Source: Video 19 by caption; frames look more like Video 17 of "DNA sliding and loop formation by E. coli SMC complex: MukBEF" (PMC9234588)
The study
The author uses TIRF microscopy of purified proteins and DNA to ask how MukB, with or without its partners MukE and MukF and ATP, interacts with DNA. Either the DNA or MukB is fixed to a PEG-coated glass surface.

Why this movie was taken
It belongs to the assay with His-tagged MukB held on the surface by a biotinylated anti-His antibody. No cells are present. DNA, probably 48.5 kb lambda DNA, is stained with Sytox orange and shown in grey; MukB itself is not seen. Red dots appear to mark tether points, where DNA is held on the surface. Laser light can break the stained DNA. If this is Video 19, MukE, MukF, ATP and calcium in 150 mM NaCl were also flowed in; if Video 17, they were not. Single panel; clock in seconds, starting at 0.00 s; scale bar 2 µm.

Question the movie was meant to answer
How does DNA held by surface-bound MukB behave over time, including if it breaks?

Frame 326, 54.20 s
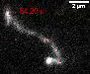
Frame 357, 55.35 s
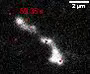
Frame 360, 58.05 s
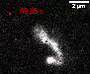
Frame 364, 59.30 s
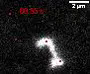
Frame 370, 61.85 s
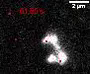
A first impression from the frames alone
The cut tail keeps to one side of its anchor for about 20 s instead of exploring all directions. Seen: in nearly every sheet frame from 54.2 to 75 s the cut-tail lobe lies on the side where its arm used to run. It rearranges within fractions of a second, so many independent orientations should have been sampled. After middle release the other arm goes mainly to the opposite side (frames 432, 438, 451), which argues against steady flow as the only cause. Established: DNA persistence length is near 50 nm, so the exit angle from one grip should be forgotten well before 1 µm. Inference: an unmarked second contact near the anchor, a patchy surface, or avoidance of the neighbouring strand may bias it. Once both arms are loose, which is which is partly an assumption.

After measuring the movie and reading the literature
A hidden fifth grip holds the cut tail
In one DNA molecule in one movie, the tail left after a cut stays on one side of its marked anchor in all 126 frames (21 seconds), most likely because it is also stuck at an unmarked spot about 0.8 micrometres away that was already there before the cut.

What cannot be tested comes first: this is one tail of one molecule, and MukB is not imaged, so the identity of the contact described here is inferred.

The movie shows a λDNA circle held on glass by surface-bound MukB. Its times match Fig. 4F, so it is Video 17, without MukEF or ATP. At about 54 s the DNA breaks between tethers 1 and 4, leaving a tail at tether 4.

The first reader said the tail keeps to one side. It does, in 126 of 126 frames. Its centre lies about 0.83 µm west, and its motion is forgotten within one or two frames, so about a hundred looks were taken. With only the other arm's sector removed, 98% of the first 92 frames lie within 30° of west.

A tail on one tether should not do this. Simulated chains stay within 0.2 µm of the anchor on average and point west less than one time in five, even with a neighbouring strand in the way. Three free tails measured the same way, two in this movie and one in video 15, show no spot that stays lit. Two of them are not perfectly even: tether 3's tail leans partly west and video 15's favours one quadrant. Flow is unlikely to be the main cause, because after tether 3 lets go the second arm reaches east of the anchor in 22 of 22 frames while the tail stays west in all 22.

The cause is visible. A spot 0.8 µm west never goes dark after the cut, while DNA beyond it keeps moving. Before the cut the arm is already nearly still at that spot, with about half the sideways motion of the right arm at the same distance from tether 4 (ratio 0.48, 95% 0.42-0.54). A string fit places the arm's pin at 0.75-0.8 µm, not at the mark. The best reading is a fifth, unmarked contact present from the start. A point cannot be told from a short stretch stuck to the glass.

The paper marks four tethers and reports no fifth. It uses this molecule's failure to slide back through tether 4 as support for one-way sliding. If the tail is also held further out, that test is confounded for this molecule; the ratchet is not refuted. Multi-point capture is in the paper and sticking is known in tethered-DNA work, so this is a new case of a known kind. Imaging MukB, or mapping stillness along other molecules before cutting, would decide.

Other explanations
Steady flow (about 4%). For: DNA was loaded under flow, and P3's free tail leans partly west. Against: after release the other arm reaches the east side in 22 of 22 frames while the tail is west in 22 of 22. That arm's centroid range of -69° to +90° was measured with the west masked out, so it shows spread within the unmasked side only. Flow does not predict a pin before the cut.
Avoidance of the neighbouring strand, or exit direction set by the grip (about 3%). Against: simulated strand exclusion gives R 0.08-0.17 (observed 0.977) and 19%; the tail stays west after that strand leaves; exit angle is lost over about 50 nm (established).
Compact MukB-DNA bulb with no surface contact (about 4%). For: bright round lobe; bulbs are reported in the paper. Against: it would swing, and it would not pin the arm before the cut. Not excluded by a MukB image, as there is none.
Chance or artefact (about 1%). Against: correlation lost in 1-2 frames, no duplicates, no mark at Q, other tails move.
Swap of arm identity after frame 418: possible in single frames, but the first 92 frames do not depend on it.

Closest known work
Nearest: PMC9234588 (source, opened). Same molecule, multi-point capture, and a tail that does not run back through point 4, read as one-way sliding. What is left as new: the measured side bias and an unmarked contact 0.8 µm from point 4.
PMC4176382 (opened, passages): transient surface sticking, also near the tether point, as a known artefact in tethered-particle work. Same kind of cause; beads, no cut tail.
PMC4937444 (opened, passages): MukB holds circular but not linear double-stranded DNA after high salt; release on linearisation tested in bulk. No tail motion.
PMC6187709 (opened, passages): nothing relevant under the words searched.
PMC8669397, PMC7617805 (title and opening only): MukBEF structures.
Five searches found no report of this contact.

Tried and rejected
Steady flow. Free single tether, by simulation and controls. Strand exclusion, simulated. Duplicate frames. A first pre-cut fluctuation measurement mixed the two arms and was discarded, then redone along traced paths and bootstrapped under three settings. The masked resultant of 0.993 is partly imposed by its mask and is not used; the late other-arm resultant of 0.62 also depends on a mask. Tail flux (0.18-0.26 of the total) was not turned into a length, because of TIRF depth weighting and saturation. Video 16 was too small, with the clock over one tether. Not run: hydrodynamic simulation, molecule-by-molecule scoring of the wide-field movie.

